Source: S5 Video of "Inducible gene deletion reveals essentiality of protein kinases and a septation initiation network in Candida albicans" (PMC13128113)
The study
The authors delete putative essential protein kinase genes on demand. An extra gene copy, flanked by target sites of the recombinase FLP, is cut out when the cells are passaged in a medium that induces FLP. They then ask whether the cells can grow and what they look like.

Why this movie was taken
It is the control for the movie of cells losing the kinase gene orf19.5376. The strain filmed (M7, background SC5314) went through the same overnight induction in YCB-BSA-YE medium to excise the extra copy, but keeps one of its own endogenous orf19.5376 alleles. Cells were diluted in water, placed in a 35 mm dish, covered with a YPD agar pad and kept at 30°C. Single panel, transmitted light (DIC), no fluorescent marker. One image every 5 min on a Leica DMI6000 inverted microscope; the printed clock (h:min) runs from 00:00 to 12:00. No scale bar is visible in the two frames seen.

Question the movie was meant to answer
How do cells that keep one endogenous copy of orf19.5376 grow and divide after the induction treatment, and what shape do they have over time?

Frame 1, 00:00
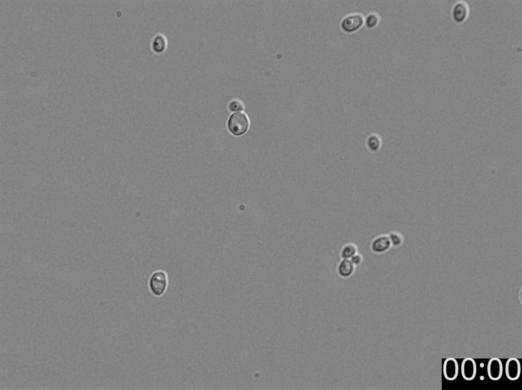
These *Candida albicans* cells are in the budding yeast form and have just been moved from overnight FLP-induction medium to rich YPD at 30°C. Isolated ovoid cells are interspersed with mothers bearing smaller daughters, plus one cluster of three, and none carries a germ tube or hypha. In yeast growth generally, a cell commits to division in G1, polarizes actin and secretion to a bud site, fills the bud, passes a nucleus through the neck, then builds a septum and separates. Protein kinases drive and coordinate many of these steps, so losing an essential one could stall growth or distort cell shape.

Here the induction should have excised the extra orf19.5376 copy, though DIC cannot show that, and one endogenous allele remains. The control therefore tests whether the treatment itself, or having a single allele, disturbs proliferation.

The attached small daughters show that some cells had begun budding before filming, but a still frame cannot tell active buds from arrested or finished ones that have not separated. Larger cells contain a smooth, rounded region, probably the vacuole, and the largest mother also has a dark inclusion, perhaps a vacuolar granule. The wide variation in size probably reflects mixed ages and cell-cycle stages. Regrowth in YPD should show which cells are viable.

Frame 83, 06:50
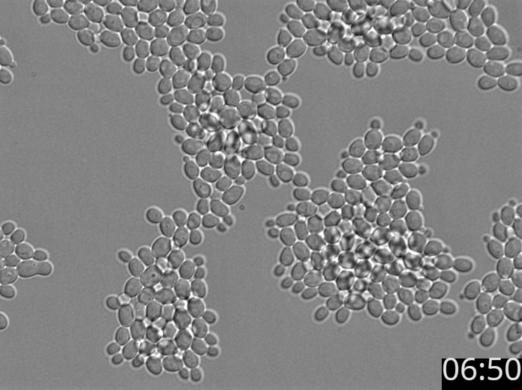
The cells leave a lag and enter sustained yeast-form proliferation, so neither the induction treatment nor carrying a single orf19.5376 allele prevents growth or division. For about the first hour they enlarge but barely bud, probably rebuilding ribosomes and biosynthetic capacity in rich medium. By just over two hours most have new buds. The small solitary cell enlarges first and buds later, consistent with size-dependent commitment in G1.

The largest mother buds opposite its attached daughter, and that daughter later buds too. This settles the earlier ambiguity for this pair: it had probably finished dividing without separating.

The isolated founder in the lower left gives rise to about 60 cells, implying a doubling roughly every hour once growth resumes. Progeny remain mostly ovoid, with many small buds at colony margins and no hyphae. Neighbouring colonies now touch, and their crowded centres look out of focus, probably because cells are stacking beneath the agar.

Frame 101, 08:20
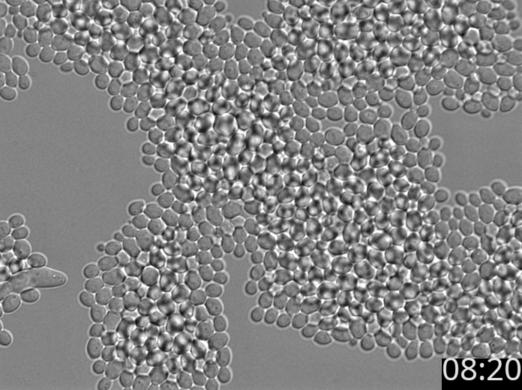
The yeast cells keep proliferating at a high rate, and the colonies now grow upward as well as outward. Each rim advances by only a few cell widths, while the zone of overlapping, out-of-focus cells spreads from the centres until it joins across neighbouring colonies. Crowded interior cells are probably pushed into a second layer once friction and the agar resist sideways movement. This supports the stacking suggested earlier, and means that colony area now underestimates cell number. Rim cells remain ovoid and form no hyphae.

One cell at the left edge is a clear exception. It starts this interval as an ovoid mother with a wide-necked bud and barely lengthens until about 07:25. The bud's end then narrows and regrows, so that by 08:20 it forms a tapered body roughly three times the length of its neighbours, with no visible septum or separation. Polarized growth has restarted without completed division, possibly through a cell-cycle or cytokinesis defect. In the companion movie of cells losing the kinase, elongated, wide-necked buds like this one are common by about six hours, so low or lost kinase function in this single cell is possible. Because its neighbours divide normally, a sporadic fault such as aneuploidy is as plausible.

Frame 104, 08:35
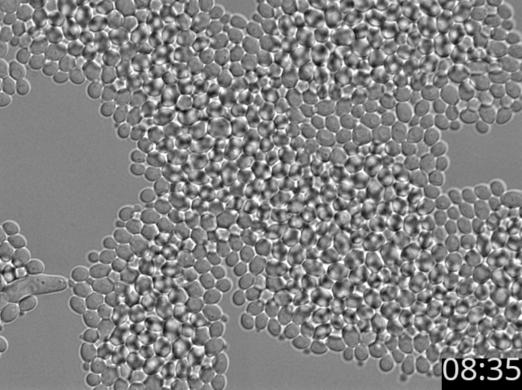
The yeast cells keep dividing, and the added volume pushes existing rim cells outward, apparently more than those cells' own growth does. Recognisable pairs at the central colony's left margin travel together by about half to one cell width in 15 minutes, keeping their ovoid shape and neighbours, while new small buds project from the lower rim. The advancing fronts close the slit within the flat zone below the upper-right colony and narrow the channel beside the lower-left one. Where the fronts meet, cells become tightly packed and many-sided, and stacking begins to invade the flat junction between the central and lower-left colonies, probably because sideways escape is blocked.

The tapered cell barely lengthens, and its tip is nearly reached by the approaching colony. In other work, hyphae commonly extend by several micrometres in this time, so this cell looks unlike an actively growing hypha. Its polarized growth, inferred earlier, has now slowed or paused, but it still shows no visible septum.

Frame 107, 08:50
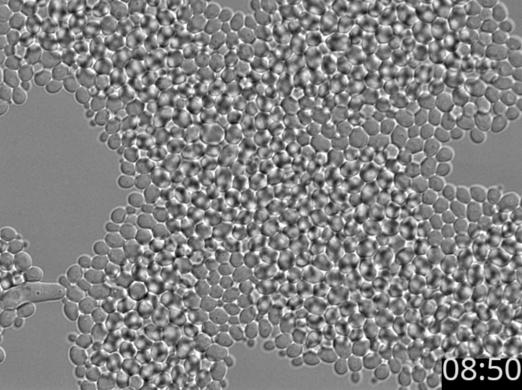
The dividing cells of the lower-left and central colonies close the channel between them like a zip. The point where the two fronts meet travels several cell widths in 15 minutes, fastest at first, whereas each free rim moves by only about one cell width or less. Little extra growth is needed, because two slowly advancing fronts meeting at a narrow angle make the join run ahead quickly.

The newly joined cells press into a many-sided sheet that stays mostly flat, while the older junction above it becomes overlapped. This lag fits the earlier idea that blocked sideways growth must build pressure before cells stack. Stacking also eats into the flat zone below the upper-right colony.

The tapered cell's tip now meets the lower-left colony. It shows no clear lengthening or septum, so contact cannot have caused its earlier slowing, but could now hinder extension. Ovoid rim cells still carry small buds and no hyphae, so division continues with one endogenous allele.

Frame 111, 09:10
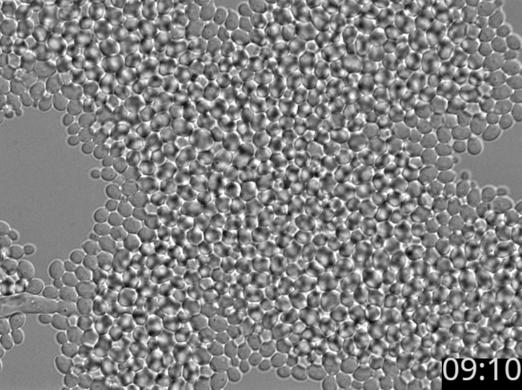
The yeast colonies now turn their newly joined borders into multilayer. The many-sided sheet between the lower-left and central colonies was still flat at 08:50. It is overlapped along most of its length within about 15 minutes, and only the part nearest the open gap stays flat. The younger end stacking last fits the earlier idea that enclosed cells keep dividing until pressure lifts some out of the plane, probably helped by the yielding agar pad. The flat zone below the upper-right colony shrinks in the same way, while free rims stay one cell deep, budding and ovoid.

The tapered cell starts to elongate again. From about 09:00 its tip narrows to a nub that pushes between two lower-left rim cells, and by 09:10 this new part is a little over one cell width long, set off from the older body by a shallow notch. It lengthens while the colony's rim advances the other way, so it is growing rather than being carried. A fresh bud at the tip, not continued hypha-like extension, best explains the notch. Contact with the colony therefore has not stopped its growth. No septum is clear yet, and no other cell shares its shape.

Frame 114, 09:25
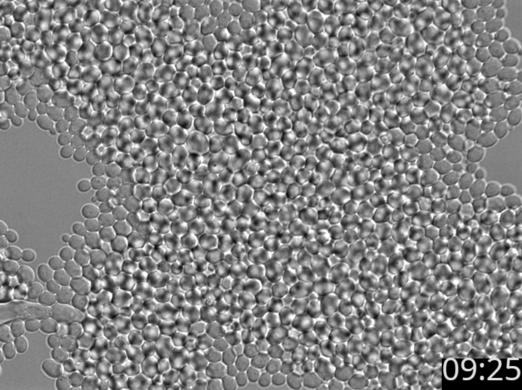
The yeast colonies keep expanding at a nearly steady pace, as if growth were shared between spreading and stacking. On the central colony's left side, the free edge and the boundary of the overlapping zone both advance by about one cell width, so the flat rim stays only a few cells wide. Sideways pushing probably works only across this narrow band; deeper in, resistance is high enough to lift cells out of the plane. Recognisable interior cells move outward less than rim cells do, as expected if divisions throughout the crowd add up toward the edge. Enclosed flat zones keep shrinking, and the notch beside the upper-right colony fills.

The tapered cell's new apical part keeps growing, from a little over one cell width to more than two in 15 minutes, and widens into a spindle. Its tip moves deeper into the lower-left colony while that colony's rim advances the other way around it, and the length gained beyond the notch shows true elongation rather than a push from the base. The notch sharpens into a waist, with a faint line across it that could be an early septum. In this respect the cell behaves like a pseudohypha, budding from its end without detaching. Rim cells remain ovoid and budding.

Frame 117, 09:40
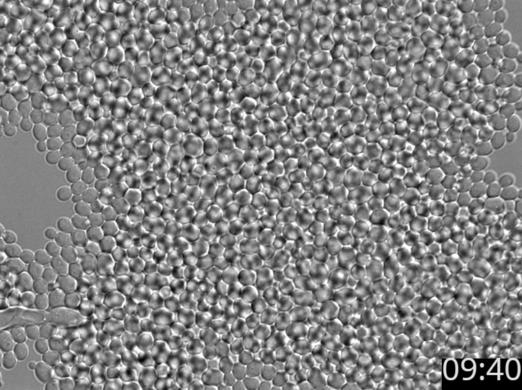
The yeast cells keep dividing and their free fronts advance at a steady pace, so neither crowding nor a single orf19.5376 allele has yet visibly slowed expansion. On the central colony's left side, a recognisable protruding rim cell is carried outward by slightly more than one cell width, while a large interior cell shifts only about a quarter of one. This again fits divisions throughout the crowd adding up toward the edge. The stacked zone follows at a similar pace, covering most of the flat patches beside and below the upper-right colony. The small colony around the tapered cell's base now joins its neighbour more broadly, rounding off the gap.

The tapered cell's apical part grows more slowly, reaching nearly three cell widths. Its tip now holds its place against the stacked cells that reach it, while the waist slides back toward the base. A cross-line at the waist becomes distinct, favouring a septum and so weakening the idea that cytokinesis had failed completely, although no wall stain confirms it. Rim cells remain ovoid and budding.

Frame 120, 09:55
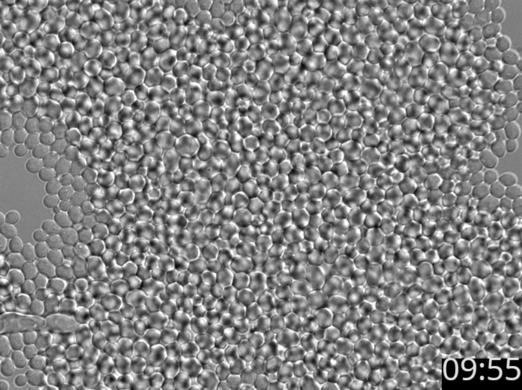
The yeast cells close the remaining gap between colonies from several sides at once, still at an undiminished pace. Over 15 minutes the central colony's rim pushes about one cell width into the open space while the fronts above and below it converge, and the small gap beneath the tapered cell fills. Interior landmarks, such as one unusually large round cell, shift only about a third of a cell width, again consistent with outward movement adding up across the crowd. Stacking covers most of the flat patch at the lower edge of the view, while free rim cells remain ovoid.

The tapered cell's waist now separates two rounded-shouldered segments with a clear line between them. This favours a septum over a chance overlap: the cell more likely elongates, divides and fails to separate. In *C. albicans* generally, constrictions at septa mark pseudohyphae rather than true hyphae (PMC3873432). The apical segment shows no further measurable lengthening, although stacked cells now obscure its tip.

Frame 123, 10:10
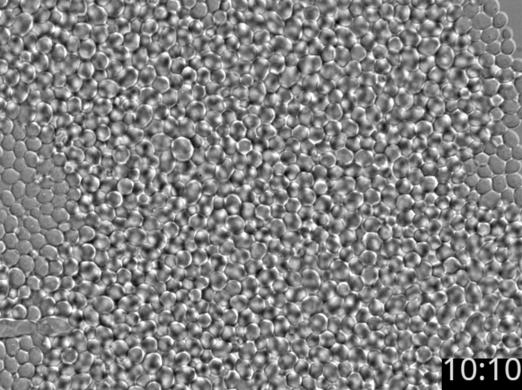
The dividing yeast cells finish closing the gap between the left-hand colonies within the field, and expansion has not visibly slowed. Fronts above, below and beside the gap each need to advance only one or two cell widths, so together they shrink it to a small notch by about 10:05 and fill it by 10:10. The newly enclosed cells flatten against one another into a many-sided sheet. A smaller notch at the right margin fills the same way.

Stacking advances about one cell width into the left sheet, but most of that sheet is still one layer, again consistent with pressure building after sideways escape is blocked. With that free edge gone, continued growth should appear mainly as layering, and rim advance can be judged only at the upper right.

The tapered cell shifts slightly outward with its neighbours and its tip gains no ground. Its growth instead seems to move to the waist: a small body appears against one flank there at about 10:00 and by 10:10 is a smooth oval wedge a little over one cell width long. It is probably a lateral bud emerging just behind the septum, although a neighbour squeezed into the same space could look similar. The apical segment's outline has blurred, probably from overlying cells.

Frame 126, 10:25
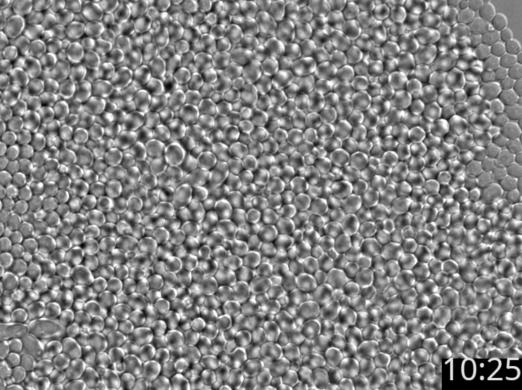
The enclosed yeast cells on the left now pile into several layers, as expected once closure of the gap left them no free edge within the field. The many-sided sheet is still largely flat at 10:15, is broken up by overlapping cells by 10:20, and is almost wholly overlapped by 10:25. The right-hand rim stays flat in the same focal plane, so defocus cannot explain the change. Continued division probably raises pressure until cells buckle out of the layer.

Crowding has not stopped sideways flow. The large round interior cell drifts about half a cell width toward the left, so material is probably still pushed beyond the field. The free rim at the upper right keeps its ovoid cells but gains no net ground into the open corner, perhaps because the leftward drift of the whole crowd cancels its own spreading.

The tapered cell is carried outward too, tip and waist moving together, so its apical segment is displaced rather than extending. The smooth body beside the waist lengthens from about one and a half to nearly two cell widths, and stays joined at the same point just behind the cross-line. Growth from a fixed point makes a lateral daughter much likelier than a squeezed neighbour, and pseudohyphal filaments are typically branched (PMC3873432).

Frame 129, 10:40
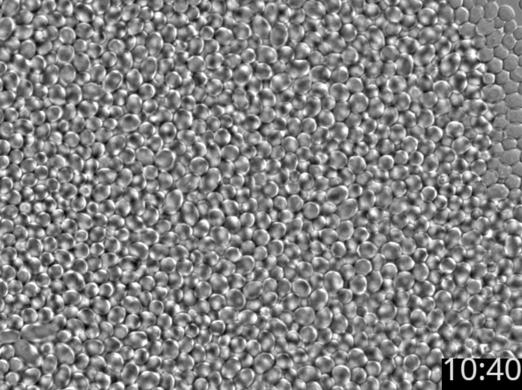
The enclosed yeast cells have now lost nearly all of their single-layer space on the left. The last flat, many-sided cells along that margin are overlapped by about 10:35, so further division there can show only as layering or as flow out of the field. Both continue: the large round interior cell drifts by a little over half a cell width further left, and its outline fades, probably as other cells slide over it. At the upper right, the free rim, which had gained nothing in the previous quarter hour, moves about one cell width and fills the last open corner by 10:40, so no free edge remains in view. The stacked zone behind it advances more unevenly. Landmarks spread apart in the plane by less than 1% in area per five minutes, against about 6% for hourly doubling. Most new volume must therefore go into layers, or growth has slowed; this movie cannot separate the two.

The tapered cell moves outward with no measurable change from waist to tip, again displacement rather than elongation. The smooth body still joins the waist at the same point and now reaches about two cell widths, strengthening the case for an attached lateral daughter. No other filament-like cell is evident, and visible cells remain round to ovoid.

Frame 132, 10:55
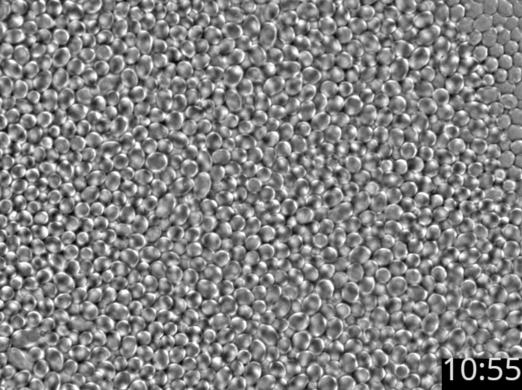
The yeast cells keep moving and layering, and the flow still falls off across the field. Cells near the left margin move about two-thirds of a cell width left in 15 minutes, those in mid-field slightly more than half, and those on the right about a third, while cells low in the view also move downward by about half a width. This fits movement that builds up through a growing crowd, as before. The shared part of the flow probably comes from growth further right, although slight stage drift cannot be excluded.

At the upper right, stacking overruns about one cell width of the flat zone and more from below, while the flat cells themselves barely shift. Growth there now appears mainly as layering, since no open space remains in view.

The tapered cell is carried outward by nearly a cell width without lengthening. Its waist persists close to the edge of the view, and the lateral body again keeps its place against it. Sharing a junction through steady growth and transport, the two are most simply mother filament and attached daughter. Other visible cells remain round to ovoid.

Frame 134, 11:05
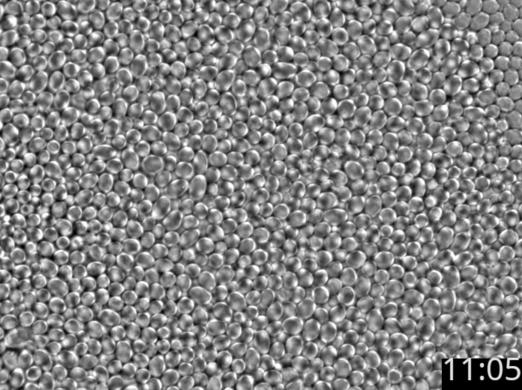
The yeast cells keep creeping outward and layering, but this short interval brings little new change. Most recognisable cells shift left and slightly down by about a third to half a cell width. Cells near the left margin move about half a width, while the large round cell, deeper in, moves about a third. Stage drift would move all cells equally, so part of the motion is real flow, as expected if growth within the crowd adds to a shared push.

At the upper right, stacking nibbles at the lower end of the flat strip, while its many-sided cells barely move.

The tapered cell is leaving the field. Its older body and waist pass out of view by about 11:00, but the apical segment can still be followed frame by frame as a smooth, blurring body at the left margin, and the lateral daughter beside it is partly covered by 11:05. Both are being overlaid and carried off, so no further growth of either can be judged. Other visible cells remain round to ovoid, without hyphae.

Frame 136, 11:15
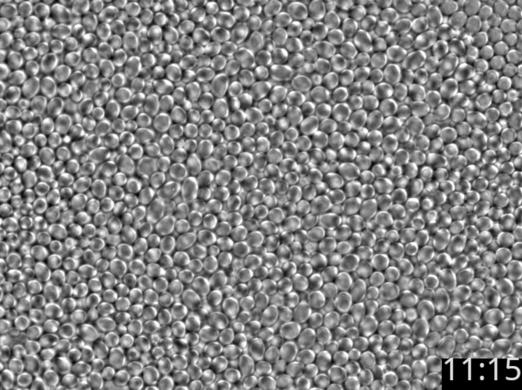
The yeast cells now convert almost all of the last flat zone within the field into crowded, overlapping tissue. At the upper right, the lower part of the strip loses its neat many-sided packing over these ten minutes, leaving clearly flat cells only near the corner. Cells there probably continue dividing with little sideways room, so they are squeezed or lifted out of the plane, although a small focus change could exaggerate their rounder look.

Outward flow continues unevenly. Cells near the upper left margin move more than half a cell width, the large round cell deeper inside and the mid-field cells just under half, and cells on the right about a third. This repeats the gradient seen at 11:05 and again favours growth adding up through the crowd over pure stage drift. The large round cell's outline fades, probably under overlying cells.

The tapered cell's apical segment fades almost completely beneath overlapping cells at the left margin. Visible cells remain round to ovoid, though individual buds can no longer be reliably distinguished from neighbours.

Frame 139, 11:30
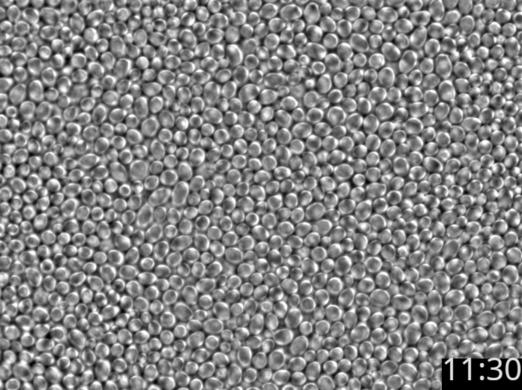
The yeast cells lose their last clearly flat patch. The many-sided sheet at the upper-right corner breaks up over about ten minutes into rounder, overlapping cells, so essentially the whole field is now crowded and multilayered. Continued budding with no free edge probably lifts cells out of the plane, as it did at the earlier junctions.

Flow has not slowed. The side-by-side pair near the upper left margin moves about four-fifths of a cell width left and slightly down, the large round cell deeper in about two-thirds, and several mid-field cells about half. The gradient again fits growth adding up through the crowd, although slight stage drift could contribute to the shared part.

The large round cell's outline becomes clearer again, so its earlier fading was not lasting burial; neighbours probably shift over and off it, or its depth relative to focus changes. Visible cells remain round to ovoid, some moderately elongated, with no hyphae, so a single orf19.5376 allele still supports yeast-form growth.

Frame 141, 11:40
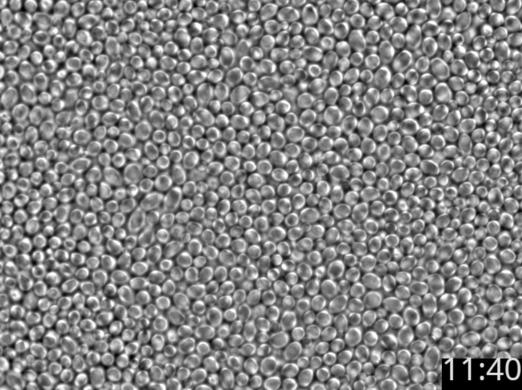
The yeast cells form a continuous multilayer with no flat space left in view, and the crowd still flows outward without slowing. In 10 minutes cells near the upper left margin move just over 0.6 cell width left and slightly down, while the large round cell and cells in mid-field and to the right move about half a width. Per minute this is at least as fast as before 11:30. The gradient persists but is shallow, so growth within the crowd still contributes, on top of a large shared component that could include a push from beyond the right edge or stage drift. Speed of flow alone therefore does not measure growth rate.

A loose cluster of larger ovals beside the large round cell travels with little rearrangement, so neighbours flow together locally. Their outlines sharpen or darken unevenly, probably as depth or overlying cells change. They may be older or larger-lineage cells, but their ancestry cannot be traced.

Individual divisions cannot be counted, but visible cells remain round to ovoid without hyphae, so yeast morphology is retained with one orf19.5376 allele.

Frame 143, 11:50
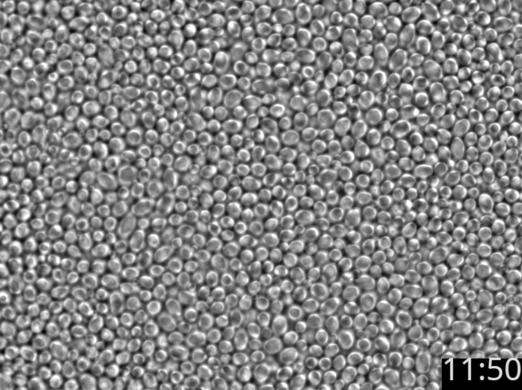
The yeast cells keep spreading as a dense, multilayered crowd, and the flow as a whole is still getting faster. In ten minutes, cells near the lower left margin move about 0.8 cell width, mostly left with some downward drift, against a little over half a width in mid-field and to the right. Cells near the upper edge descend only slightly, while many lower down descend two to three times as far. The crowd is therefore stretching vertically, as internal growth would cause, but sideways stretching has become weak, because cells at the right now move left as fast as those in mid-field. A push from growth beyond the right edge, or stage drift, probably supplies much of this shared motion. The faster flow is thus not evidence of faster division.

The large round cell moves only about half a width, while the longer ovals below it move about three-quarters, so the gap between them widens slightly. This qualifies my 11:40 picture of a cluster travelling with little rearrangement: cells wedging between them, or layers sliding, could separate them. Those ovals remain separate and moderately elongated, with no hyphae visible. Individual divisions still cannot be resolved.

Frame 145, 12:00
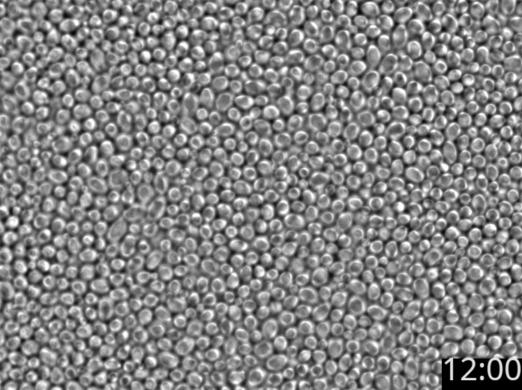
The yeast cells end the 12 hours still crowded, multilayered and moving. Cells near the left margin move about 0.7 to 0.9 cell width in ten minutes, against about 0.6 to 0.7 in mid-field and to the right, so most of the leftward motion is now shared and could come from growth beyond the right edge or from stage drift. The remaining in-plane spread is under 1% in area per five minutes, so continued growth must be going mainly into layers, or has slowed.

The large round cell and the longer ovals below it now move together, about 0.7 width, and keep almost the same spacing. The widening I noted at 11:50 was therefore brief or close to measurement error, not sustained separation. One neighbouring oval loses its outline, probably because cells overlie it.

Over the whole movie, cells keeping one orf19.5376 allele recover after a lag, double about hourly early on, and remain mainly budding ovoid yeast. The lone tapered cell, which grew like a pseudohypha, never became a wider pattern. If excision worked as intended, widespread arrest or abnormal shape after complete kinase loss could not readily be blamed on the induction treatment alone.

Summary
*Candida albicans* yeast grow by budding: a mother fills a bud, divides and commits again, so each founder yields a clone. Here the cells start as ovoid singles, budded pairs and one cluster of three (00:00). They enlarge for about an hour with little budding, probably rebuilding biosynthetic capacity, and most have buds by just over two hours. One founder gives about 60 cells by 06:50, implying roughly hourly doubling after the lag. Neighbouring colonies touch by then and merge further, with flat, budding rims and overlapping centres (09:10). Where fronts meet, enclosed cells press into many-sided sheets, then stack within about 15–30 minutes, probably because continued division meets blocked sideways movement. The left gap closes by 10:10 and is almost wholly layered by 10:25; the last clearly flat patch goes by 11:30. The crowd flows more than twice as fast by 12:00 as at 09:25, but mostly as shared motion; in-plane spread is only about 1% in area per five minutes. One cell grows as a short, septated filament and is the only clear shape exception.

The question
The movie answers partly: clearly for growth and shape in the first nine to ten hours, less so afterwards. After the induction treatment, cells keeping one orf19.5376 allele recover, bud repeatedly and fill the field. They remain mainly round to ovoid yeast, without hyphae. The 00:00 and 06:50 frames show the increase in number; the 09:10 rims show small buds and normal shape; 11:15 and 12:00 show that yeast shape persists. The companion movies support this: wild-type SC5314 also starts budding at about two hours, and its covered area doubles no faster (about 1.4 h, against 1.2 h here), whereas most cells losing the kinase become chains of elongated cells by six to eight hours. Stacking hides individual divisions late on, so a slowing could be missed. DIC cannot confirm excision, and subtle effects of dosage or treatment cannot be excluded.

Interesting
1. One cell (06:25 onward) makes a wide-necked bud, pauses, then tapers. It adds a new apical segment behind a waist from 09:00 to 09:40 and probably a lateral daughter at that waist from 10:00. This resembles a pseudohypha and, strikingly, the cells of the kinase-loss movie. It might have lost kinase function or have an unrelated cell-cycle fault. Its growth is certain, its cause unknown. Genotyping such cells, Calcofluor and nuclear staining, and counts against a two-allele strain would test this.

2. Enclosed sheets stack soon after fronts meet, whereas free rims stay flat. Pressure from division probably buckles the layer; I am fairly confident of the sequence, less of the mechanism. Varying pad stiffness while taking z-stacks would test it, and blocking division should stop it. The late in-plane spread is far below the 6% per five minutes of hourly doubling, so z-stacks would also show whether the rest goes into layers or growth slows.

3. Many in-focus cells look smaller and rounder at 12:00 than the 09:10 rim cells. Crowding or nutrient limitation might make cells divide at smaller size, but upright orientation, less flattening or focal depth could explain it, so confidence is low. Three-dimensional volume measurements with a wall stain, on fresh versus depleted pads, would separate these.

